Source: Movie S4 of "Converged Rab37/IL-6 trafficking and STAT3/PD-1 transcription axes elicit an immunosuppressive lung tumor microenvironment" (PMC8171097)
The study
The authors ask what the small GTPase Rab37, a regulator of vesicle transport, does in immune cells of the lung tumour microenvironment, and whether it has a part in the release of the cytokine IL-6 by macrophages. They use knockout mice, cultured macrophages and patient samples.

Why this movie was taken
It is one of a set of four confocal time-lapse movies comparing empty vector, wild-type Rab37, an active GTP-bound mutant (Q89L) and an inactive, dominant-negative GDP-bound mutant (T43N). This one is the T43N mutant. RAW264.7 mouse macrophage cells express GFP-tagged Rab37 T43N (green) and RFP-tagged IL-6 (red); overlap of the two appears yellow. Single panel, live confocal imaging with 488 and 561 nm lasers, stated as one image every 1 s for about 1 min; the printed clock runs from 0 to 1 min 2.4 s. Scale bar 10 µm.

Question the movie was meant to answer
Where are the Rab37 T43N and IL-6 signals relative to each other in a living macrophage, and how do they move over about a minute?

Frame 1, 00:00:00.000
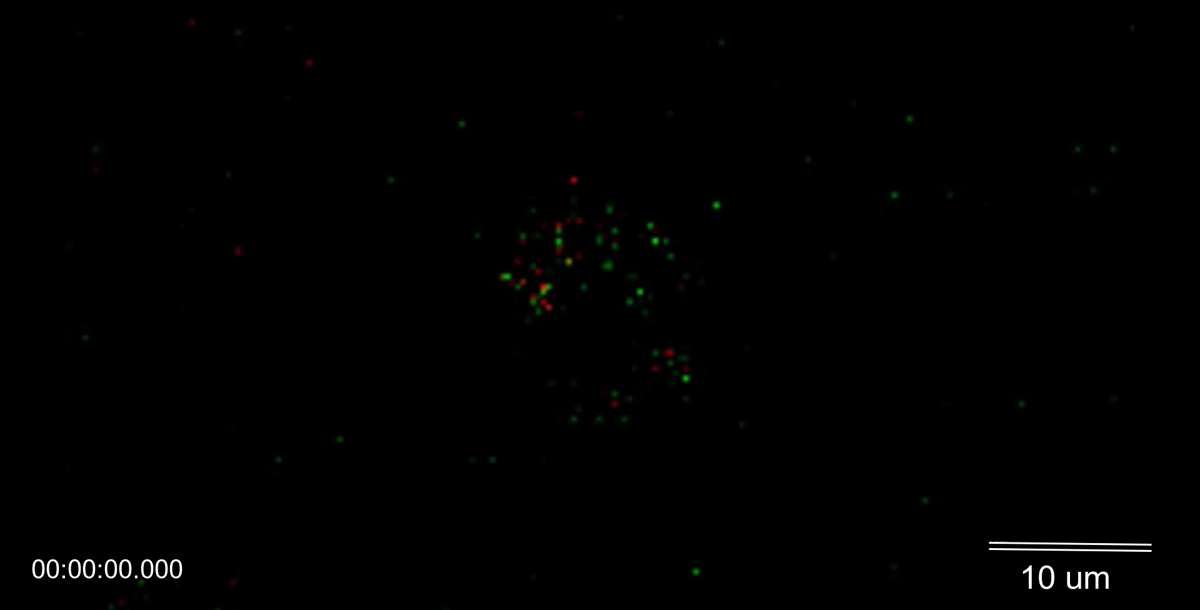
A macrophage makes IL-6 in the ER, passes it through the Golgi, and sends it to the plasma membrane in small carriers, with recycling endosomes as a known stop on the way. Rab GTPases steer such traffic: in their GTP form they sit on the vesicle membrane and recruit motors, tethers and fusion machinery, while the GDP form is generally extracted into the cytosol. T43N locks Rab37 toward GDP, and such mutants usually also tie up the exchange factor that activates the native Rab. The movie therefore tests whether IL-6 carriers still bear Rab37, and how they move, when the switch is held off.

At the start, this RAW264.7 cell holds both proteins in separate puncta spread over roughly 12–15 µm, around a dark area that is probably the nucleus, though no marker confirms it. IL-6 is richest in a cluster on one side of that area, perhaps near the Golgi, with a smaller group across from it. Rab37 T43N lies among these puncta and also where IL-6 is scarce. Most spots carry one label; only a few overlap or touch. The mutant shows little cytosolic haze, but a high display threshold could hide it, and isolated specks far from the cell warn that some dots are noise.

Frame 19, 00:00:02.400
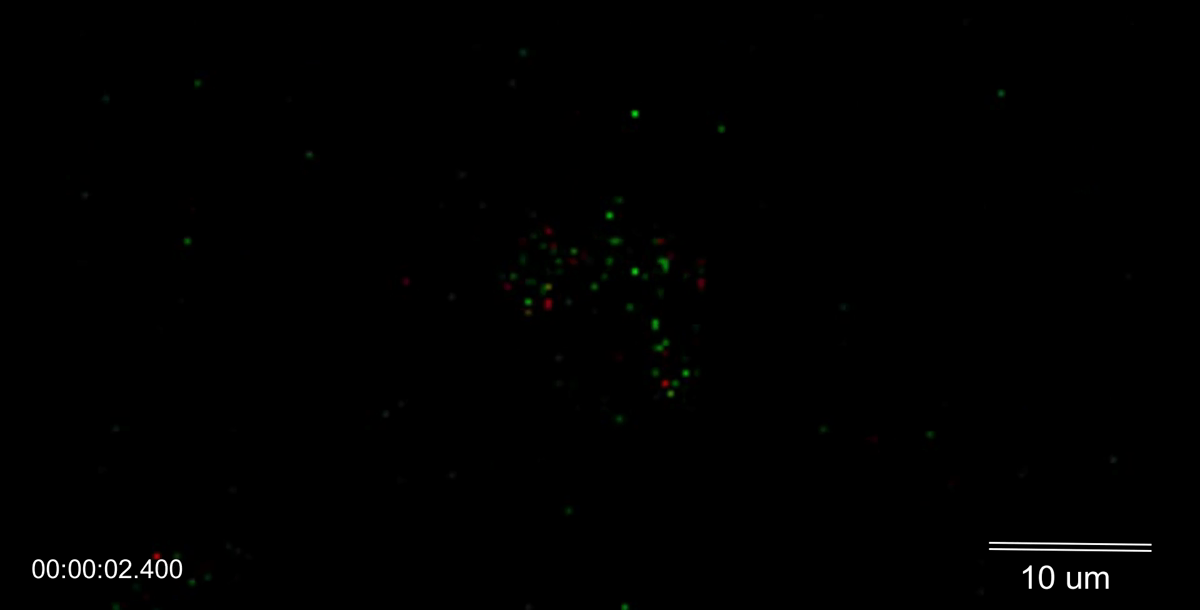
The macrophage keeps the same overall layout of compartments, and nothing yet shows carriers travelling between them. Each image, one every 1.2 s, appears to blend two successive scans, and isolated specks outside the cell come and go at that pace. Dots inside the cell do much the same, so most are probably a sparse sampling of dim compartments rather than single vesicles on the move.

The regional pattern survives this. IL-6 still comes mainly from the cluster on one side, although its brightest site gives much less IL-6 than at the start, and a little IL-6 now shows at the opposite edge. Rab37 T43N fills the inner flank of the dark area, from the upper group down toward the smaller IL-6 group, with hardly any IL-6 along most of it. The mutant may therefore mark a compartment distinct from the IL-6-rich one, though no marker says which. A chain of such dots cannot be read as vesicles on a microtubule.

Most visible IL-6 lacks detectable Rab37 in any one image, and a vanished IL-6 dot is not secretion.

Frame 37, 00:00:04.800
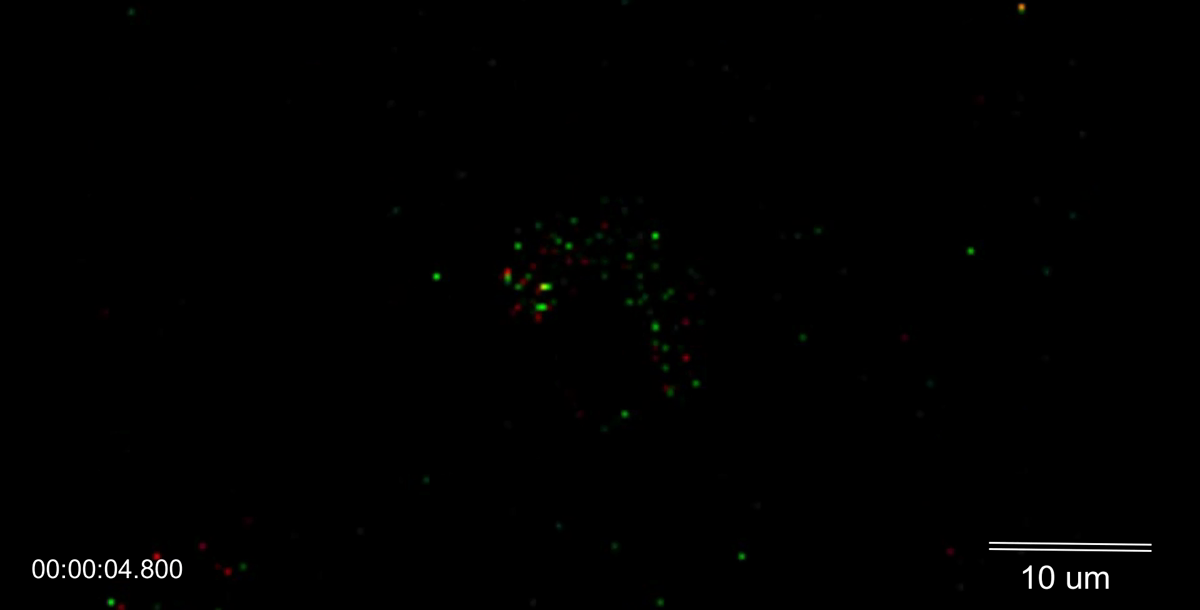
The macrophage holds one IL-6 compartment in place in the IL-6-rich cluster, and Rab37 T43N is there too. Mutant signal has come from this site in every image since the start, and IL-6 is strong again at 3.6 and 4.8 s after a dim spell, so the site outlasts the specks outside the cell and is probably a real structure: an endosome, a Golgi element or tethered vesicles. A second mixed or touching pair appears at the cluster's outer edge.

On the inner flank across the dark area, Rab37 T43N without IL-6 has also returned to one place since 1.2 s. That fits a second, stationary Rab37-bearing compartment. Motor-driven vesicles typically cover about a micrometre per second, so neither site behaves like a travelling carrier.

The mutant is therefore not excluded from IL-6 compartments. Many other IL-6 dots still lack it, but with so little signal per image a missing partner is weak evidence. The earlier dimming of the cluster was probably sampling, not release, and both proteins form an arc around the dark area, fitting membranes packed beside a nucleus.

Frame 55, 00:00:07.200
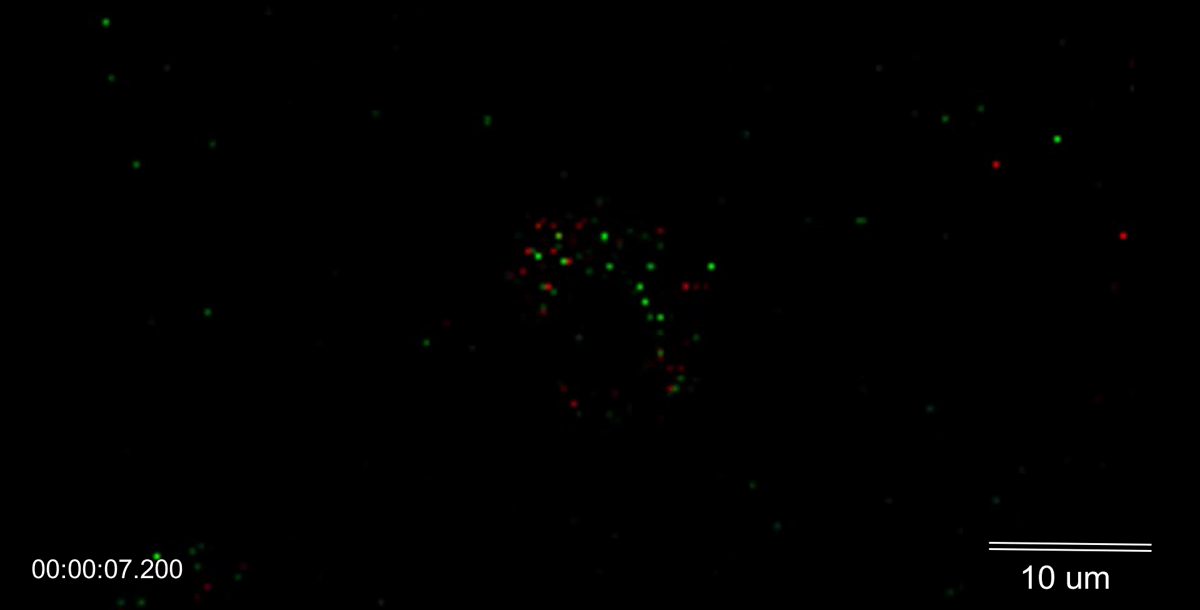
The macrophage keeps its carriers around the dark area, and the double-labelled compartment deep in the IL-6-rich cluster persists although its Rab37 T43N signal falls to about a third. The two labels now look side by side, but offsets near 0.3 µm are at the limit of sampling here and do not show vesicles parting. The mixed spot at the cluster's outer edge fades by 7.2 s, which one weak scan could cause.

Rab37 T43N again lines the inner flank of the dark area while IL-6 lies mostly outside it or at its lower end. This separation has now outlasted many individual dots, so at least part of the mutant probably sits on a different compartment from IL-6, although aggregates are possible.

An IL-6 spot appears on the far flank at 6.0 s and remains at 7.2 s. These two images share a scan, so its apparent hold does not yet show a stationary carrier. No carrier shows a directed run or release at the cell edge.

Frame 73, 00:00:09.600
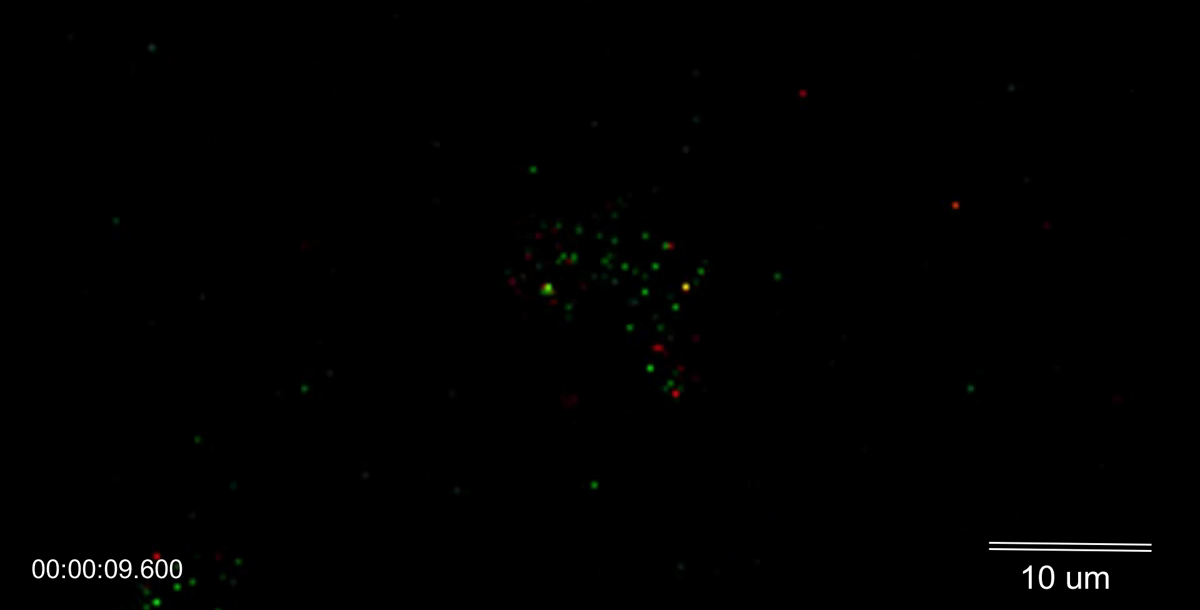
A compartment on the flank farthest from the IL-6-rich cluster now gives both IL-6 and Rab37 T43N from the same place. IL-6 was visible there from 6.0 s, and the mutant joins by 8.4 s and is still present at 9.6 s. Both signals stay within about 0.3 µm, so this is more likely a real structure, perhaps an endosome, than chance overlap. The order in which the labels appear rests on about one scan each and does not prove later recruitment. A GDP-locked Rab is not expected to load stably onto membrane; GDP-locked Rab5, for instance, is cytosolic (PMC12162657). A membrane bearing both proteins coming into focus, or two vesicles closer than the microscope resolves, would look the same.

In the IL-6-rich cluster, the deep double-labelled site is weak at 8.4 s and bright again in place at 9.6 s. IL-6 falls across the cluster as a whole, without visible transfer elsewhere. Rab37 T43N's total along the inner flank hardly changes, so the row's looser look is probably sampling.

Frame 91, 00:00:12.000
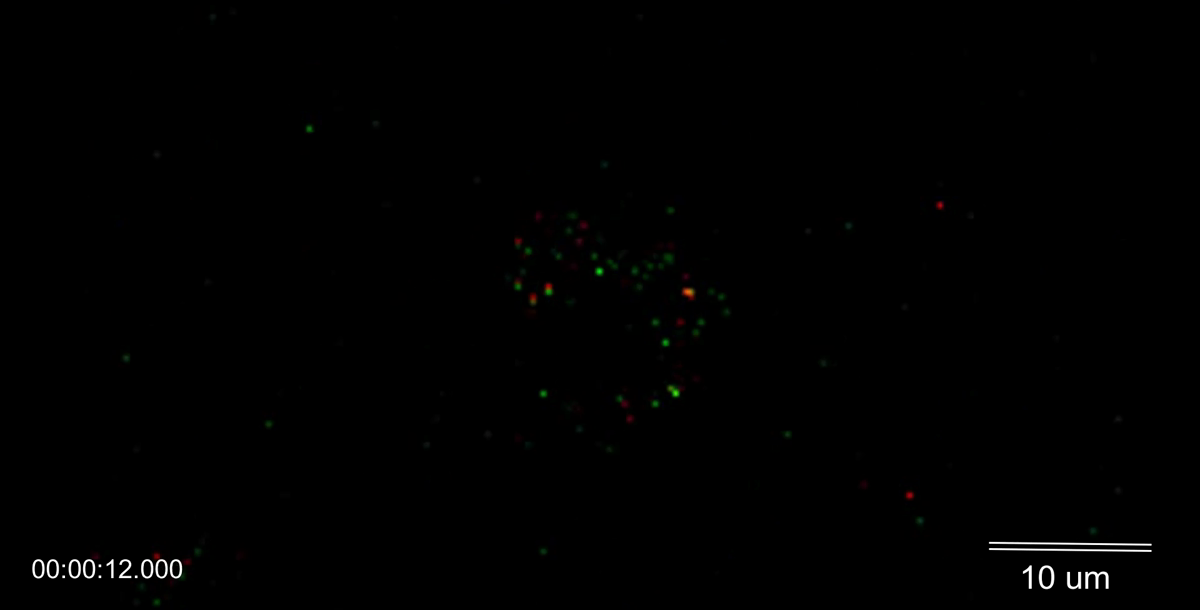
The macrophage now has two compartments that carry both IL-6 and Rab37 T43N over many seconds: one deep in the IL-6-rich cluster and one on the far flank. At the far-flank site, IL-6 roughly doubles by 10.8 s. Rab37 is nearly undetectable in that image and clear again at 12.0 s. One low scan would give this gap, so it does not show the mutant leaving and returning. The whole site lies about 0.3 µm from where it was at 9.6 s, too small a step to call movement.

The lower group gives a mixed spot and then mainly Rab37. This need not be cargo leaving, since each state lasts only one or two scans and the labels may sit on separate vesicles.

The deep cluster site keeps strong signal in both labels; whether they look merged or side by side from image to image is within the noise. IL-6 and Rab37 also appear along the lower border, more fully encircling the presumed nucleus. No directed run or release is visible.

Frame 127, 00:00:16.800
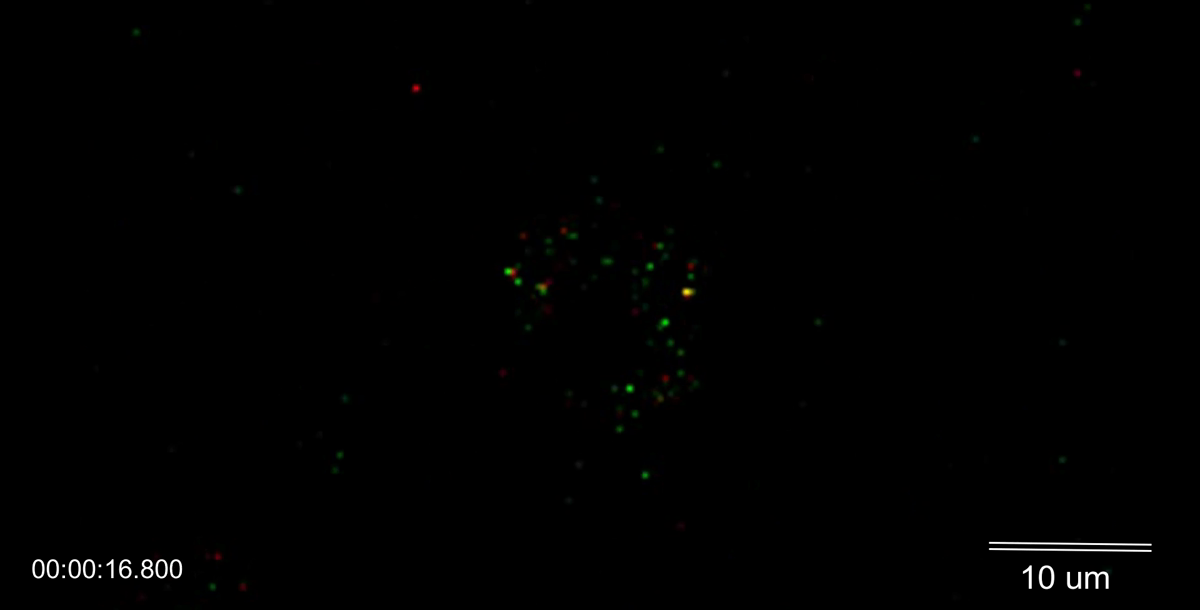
The far-flank compartment in the macrophage holds IL-6 and Rab37 T43N together throughout this 4.8 s. Both signals stay within about 0.3 µm of one place and shift from mostly IL-6 at 12.0 s to a near-even mix at 16.8 s, while isolated specks outside the cell are completely replaced. This is lasting association, either on one membrane or on vesicles packed closer than the microscope can resolve. If the mutant is on this membrane, its exchange factor may hold it there, since dominant-negative Rabs can bind that factor more strongly than the wild type does (PMC12162657 for Rab21). Overlap therefore need not mean an active Rab.

The deep site in the IL-6-rich cluster also keeps both labels. At the cluster's outer edge, bright Rab37 appears beside or over IL-6 from 15.6 s, a third place where the two coincide. The lower group is less stable: its mixed spot becomes mainly IL-6 with Rab37 beside it, then fades.

No carrier can be followed from these sites to the cell edge, so fading is not evidence of secretion.

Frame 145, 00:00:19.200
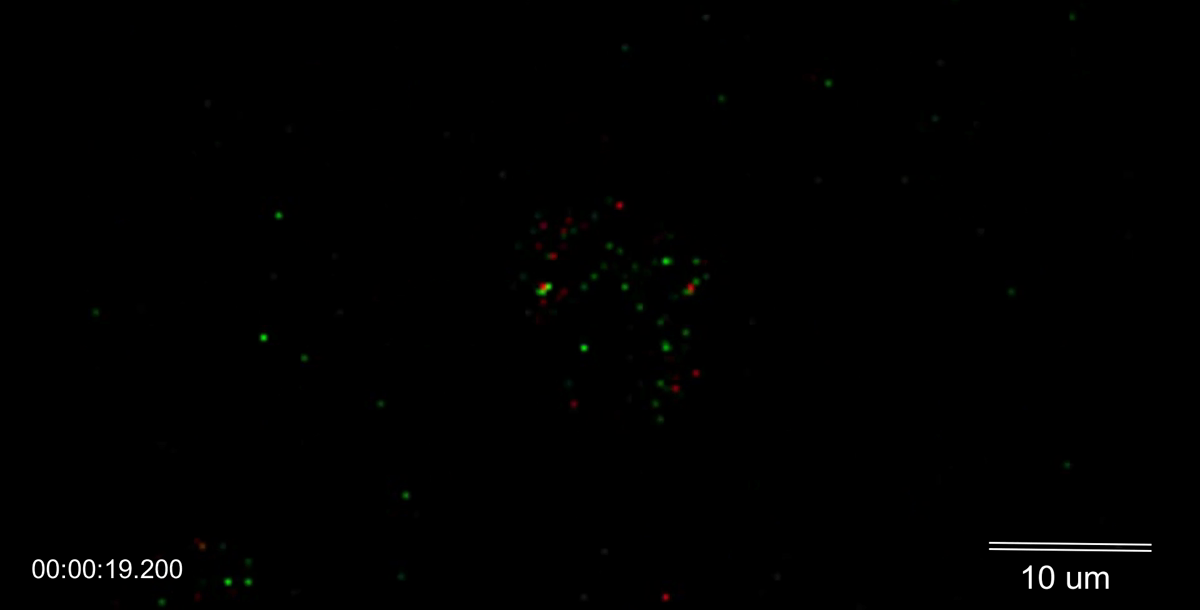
The macrophage's far-flank compartment still carries both IL-6 and Rab37 T43N. Rab37 is the stronger at 18.0 s and IL-6 at 19.2 s, with an offset near 0.3 µm in the last image. That is no larger than the sampling of the image, so it does not show the mutant parting from IL-6. The two have now shared this place for about 10 s while their balance fluctuates.

The deep site in the IL-6-rich cluster brightens in both labels, IL-6 to about 1.5 times and Rab37 to almost twice its recent level. Higher signal from one held compartment, or a slight change in focus, explains this as well as new vesicles arriving.

At the outer edge, the double-labelled spot weakens at 18.0 s and is gone by 19.2 s. A Rab37 punctum over the presumed nucleus shows in just these two images, exactly like the specks outside the cell, so it is probably noise. No carrier makes a traceable run to the cell edge.

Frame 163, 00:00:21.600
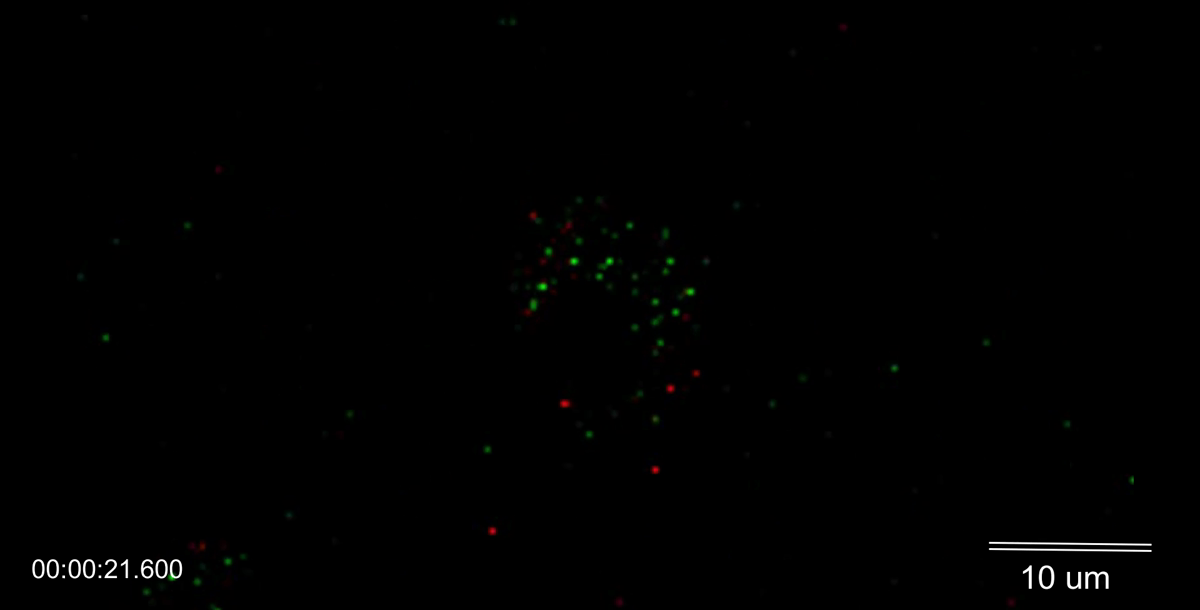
IL-6 dims at the macrophage's two main double-labelled sites at 21.6 s while Rab37 T43N remains. On the far flank and deep in the IL-6-rich cluster, IL-6 is still clear at 20.4 s and then falls in the same image. The deep site moves toward Rab37 most strongly. A single image with little IL-6 signal is enough to do this, so it shows neither a partner switch nor cargo release, and a focus change would not need to be invoked. Rab37 also brightens along the inner arc, where IL-6 remains sparse.

Along the lower border, IL-6 instead grows over the interval with almost no Rab37. One spot there strengthens from 19.2 to 21.6 s at nearly the same place, so the cell also holds IL-6 in a compartment without detectable mutant.

An IL-6 speck about 3 µm beyond the lower group appears only in the two images that share a scan, as noise outside the cell does, and cannot be called a peripheral carrier. The Rab37 spot over the presumed nucleus is gone.

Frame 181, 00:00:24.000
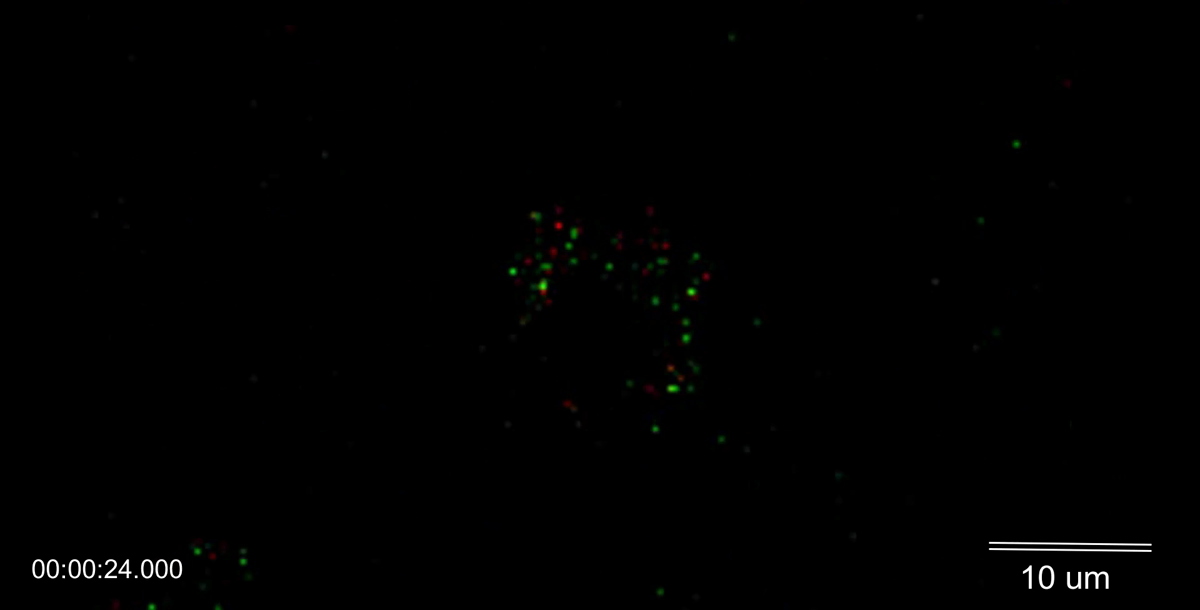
The macrophage's lower group changes from IL-6 with almost no Rab37 T43N at 22.8 s to both proteins by 24.0 s. IL-6 remains in the group without visibly travelling as Rab37 becomes plentiful there. Vesicles arriving beside the IL-6 compartment could do this; gain of mutant on the same membrane is less expected for a GDP-locked Rab. Because the change rests on one image, uneven sampling is a third possibility.

IL-6 recovers across the IL-6-rich cluster and at its deep site, so its dip at 21.6 s was not lasting loss. On the far flank, Rab37 stays bright at the same place for both images while IL-6 is weak, a low spell longer than the previous one. At the cluster's outer edge Rab37 returns with only weak IL-6. Side-to-side changes in the touching signals are too small to separate packed vesicles from one compartment.

The IL-6 speck beyond the lower group vanishes by 22.8 s, as a two-image speck would, so no secretion is shown.

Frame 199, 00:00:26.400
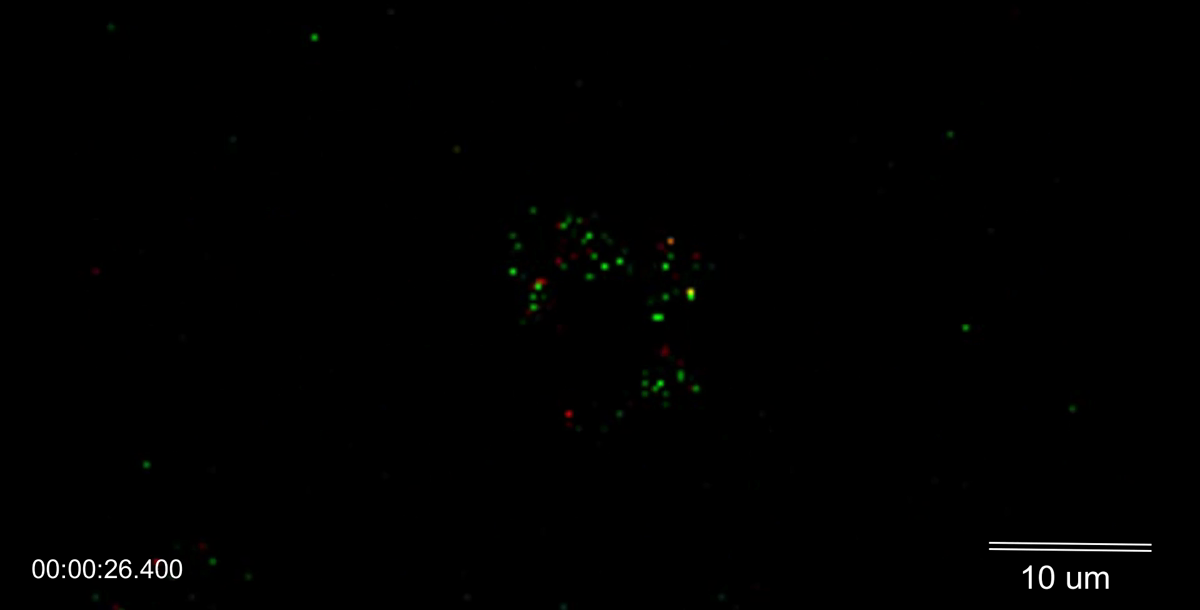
Rab37 T43N signal rises across the whole macrophage, to about one and a half times its previous level at 25.2 and 26.4 s, while total IL-6 falls by about a quarter. The rise reaches the IL-6-rich cluster, the inner arc and especially the lower group, but neither the empty background nor the neighbouring patch of cell-like signal. A synchronous increase in so many places within about a second is too fast for vesicle delivery, so a brief change in focus or detection of Rab37-bearing membrane is more likely.

On the far flank, IL-6 returns at the place it occupied before its weak spell, and Rab37 overlaps it at 25.2 s. By 26.4 s the mutant reaches about 0.3 µm to one side, a difference too small to show separation. The earlier dimming was therefore probably not cargo release.

The deep cluster site keeps both labels, and Rab37 holds at the cluster's outer edge with little IL-6. The lower group ends mainly as Rab37. IL-6 remains along the lower border, with no traceable outward run.

